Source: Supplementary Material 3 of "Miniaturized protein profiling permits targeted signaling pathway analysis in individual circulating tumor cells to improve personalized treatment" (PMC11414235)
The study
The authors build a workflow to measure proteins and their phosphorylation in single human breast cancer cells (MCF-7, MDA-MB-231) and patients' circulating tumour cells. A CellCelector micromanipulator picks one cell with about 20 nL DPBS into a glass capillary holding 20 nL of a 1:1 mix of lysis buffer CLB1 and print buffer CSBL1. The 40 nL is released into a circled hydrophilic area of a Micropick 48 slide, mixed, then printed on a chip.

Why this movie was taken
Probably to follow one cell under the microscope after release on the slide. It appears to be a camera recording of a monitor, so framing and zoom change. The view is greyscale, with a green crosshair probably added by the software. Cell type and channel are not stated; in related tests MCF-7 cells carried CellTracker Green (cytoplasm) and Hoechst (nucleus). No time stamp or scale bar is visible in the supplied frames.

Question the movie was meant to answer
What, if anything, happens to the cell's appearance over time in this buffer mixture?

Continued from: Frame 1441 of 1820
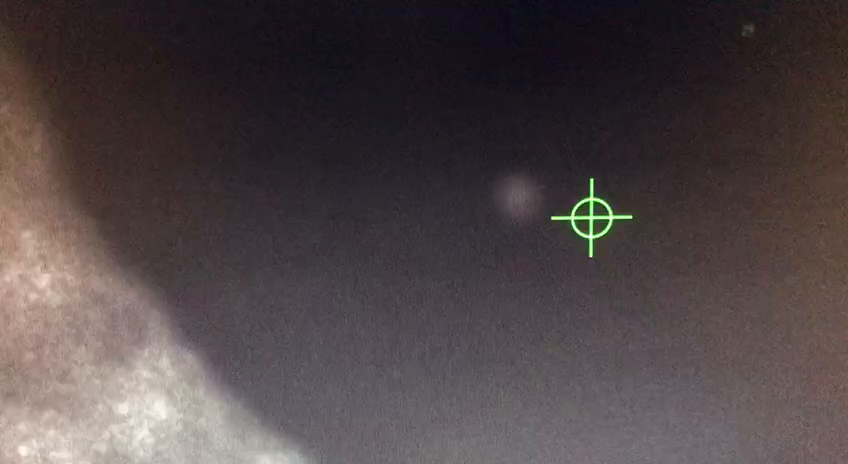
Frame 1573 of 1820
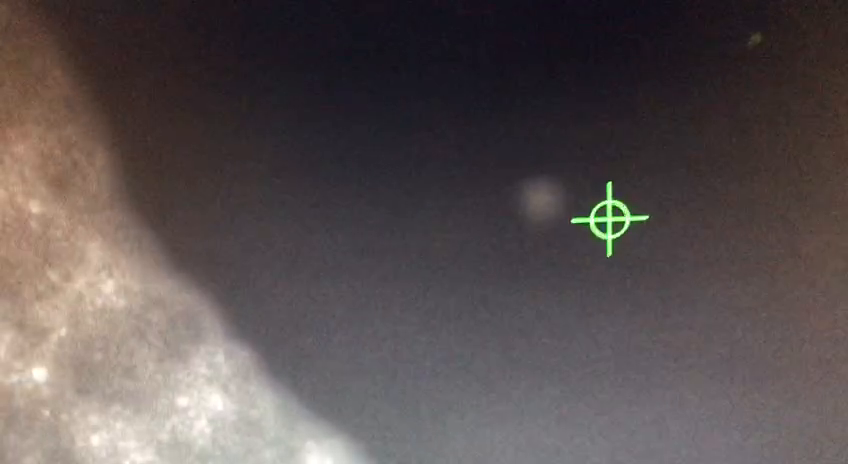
The cell's remnant changes only slightly: it remains a faint, even patch, and the stepwise fading of earlier intervals is much weaker. Its peak slips by roughly a twentieth at first, then appears to recover only because the whole recording brightens by about a tenth near the end. The remnant stays put. While the camera pulls back and its distances to the crosshair and other landmarks shrink by about 6%, its own width hardly shrinks, so it is probably some 5% broader. No fragments or spreading cloud appear.

A slowdown with continued slight broadening would suit easily released label being mostly gone and a pool held on chromatin or other poorly soluble material that is still loosening. Exponential photobleaching would also slow as signal runs out, so this does not separate the two. The interval is probably only four to five seconds, and the camera's change masks small losses. The remnant still stands out from the background, so extraction, if that is the cause, remains incomplete.

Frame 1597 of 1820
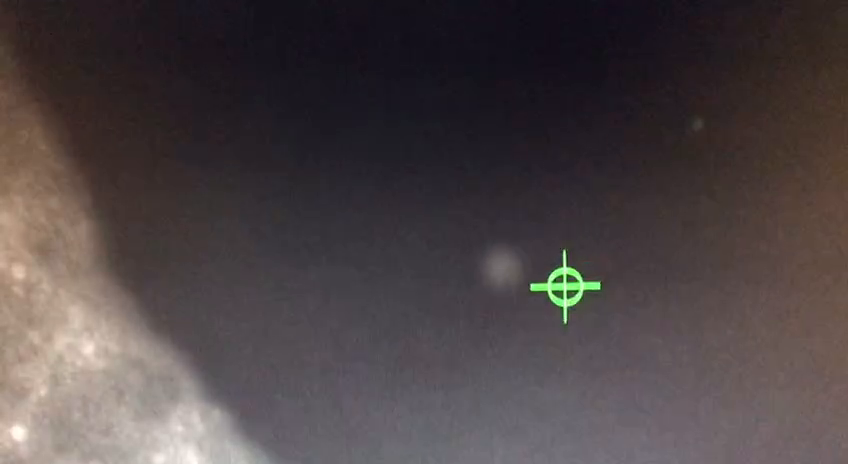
The remnant did not visibly change: its label remains a faint, even patch with no fragments, tail or further stepwise fading. Its distances to the speck and crosshair both shrink by about 8 to 9%, and its own width shrinks similarly as the camera pulls back, so it is neither drifting nor measurably swelling or collapsing. The slide surround and speck also soften slightly, so a small change in the remnant's brightness could not be read here.

Twenty-four frames are probably about a second, short compared with the earlier fading over tens of seconds, so this agrees with a slowdown but adds little proof of one. What it does show is that the remaining material is not abruptly breaking up. That would suit label held on a cohesive residue such as chromatin or cytoskeleton, but a bleached or defocused, largely intact cell would look the same.

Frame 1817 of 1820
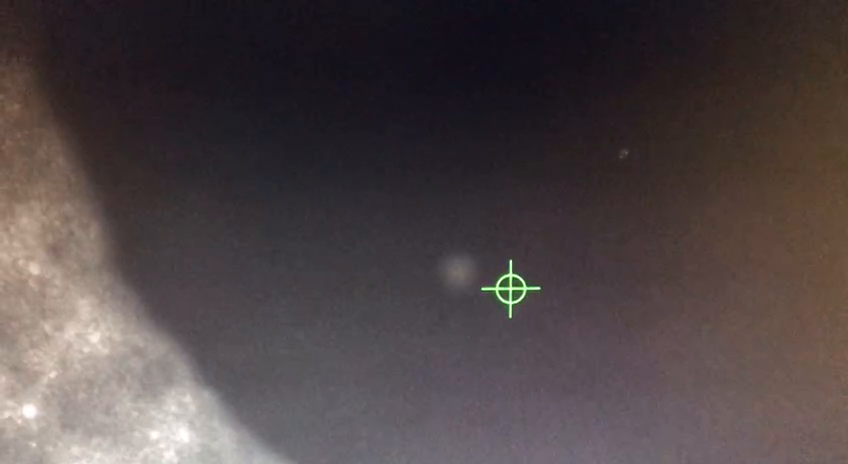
The cell's remnant is still present and shows little clear further loss. It brightens briefly with the whole recording as the camera moves, then dims again; compared with the slide surround its peak returns to about the level it had before the camera pulled back. The late dimming is therefore mostly the camera, and fits the slowdown suggested earlier. The remnant ends as a faint patch that still stands distinctly above the background. It has not drifted on the slide, and it is perhaps 5% broader once the camera's retreat is allowed for.

Across the movie, the cell held a bright, compact label, then dimmed and widened about twofold over probably close to a minute without bursting or visibly fragmenting. Most of the dimming comes from the label spreading, with a smaller net loss. Gradual permeabilisation, leaving a swollen residue such as loosened chromatin, fits best. The slide surround stays sharp, so a focus shift of the whole microscope is unlikely, but the cell alone could have risen out of focus, and photobleaching could explain the net loss. The movie thus supports gradual lysis without proving it or showing how much protein was released.

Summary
An intact cell keeps proteins and phosphorylation states inside its plasma membrane. Lysis buffer normally opens that barrier, letting soluble molecules escape into a drop roughly ten-thousandfold larger than the cell, while chromatin and poorly soluble material can stay behind. Times assume 25–30 frames per second, since no clock is shown.

To frame 233 (about 8–9 s), the presumed cell kept a compact, near-saturated label. Slight softening appeared by frame 341 (11–14 s), then it dimmed and broadened gradually. By frame 1025 (34–41 s) it was a grey, fuzzy patch. Fading slowed from about frame 1300 and was hard to detect after about 1500; the patch was still distinct at frame 1817 (61–73 s).

Relative to fixed landmarks, the patch became about 2.2 times wider, from roughly 14 to 30 µm if the scale bar reads 200 µm. The cell did not drift on the slide, burst or visibly fragment. Gradual permeabilisation with a swollen residue fits best, but remains an inference.

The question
The movie answers partly. The appearance clearly changes: the cell stays bright and compact through frame 233, softens around 341, dims and broadens through 569–1441, and then remains a faint patch. The slide surround stays bright until a late camera change and keeps its fine texture, so neither exposure nor a focus shift of the whole microscope is a likely cause.

The cause is not settled. From frame 569 to 1441 the peak falls by about 70%, but the light summed over the patch falls by only about a third in recorded grey values, so most of the dimming is spreading. The remaining loss could be leakage or photobleaching, and the cell alone may have risen out of the focal plane. Protein release and membrane rupture are not directly shown.

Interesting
1. The label broadens about twofold. As uniform swelling, that would mean about a tenfold volume increase, implausible for an intact cell but at the upper end of the four- to tenfold estimated for isolated nuclei in low-salt EDTA (PMC8933507). Swelling chromatin, flattening of the residue or upward drift could explain it. Broadening: sure; cause: unsure. Test with Hoechst and CellTracker together, z-stacks and a bead beside the cell.

2. Visible change follows a delay of about 10 s. Calcein-loaded HeLa cells were fully lysed after 12 s in a detergent buffer (PMC3279217). Detergent may need to accumulate before the membrane fails, or saturation may have hidden earlier loss. Low confidence in a true lag. Test with unsaturated direct camera data, a membrane-impermeant DNA dye and several CLB1 fractions, starting at first contact.

3. The widening takes tens of seconds, although a free protein such as GFP should cross 10 µm in about 0.6 s (PMC5764185). The visible label is therefore probably on large or cohesive material, which could bias the printed sample against poorly soluble targets. Persistence: sure; identity: unsure. Test by staining DNA and actin, comparing printed and residual protein before and after mixing, and including DPBS-only and intermittent-illumination controls.

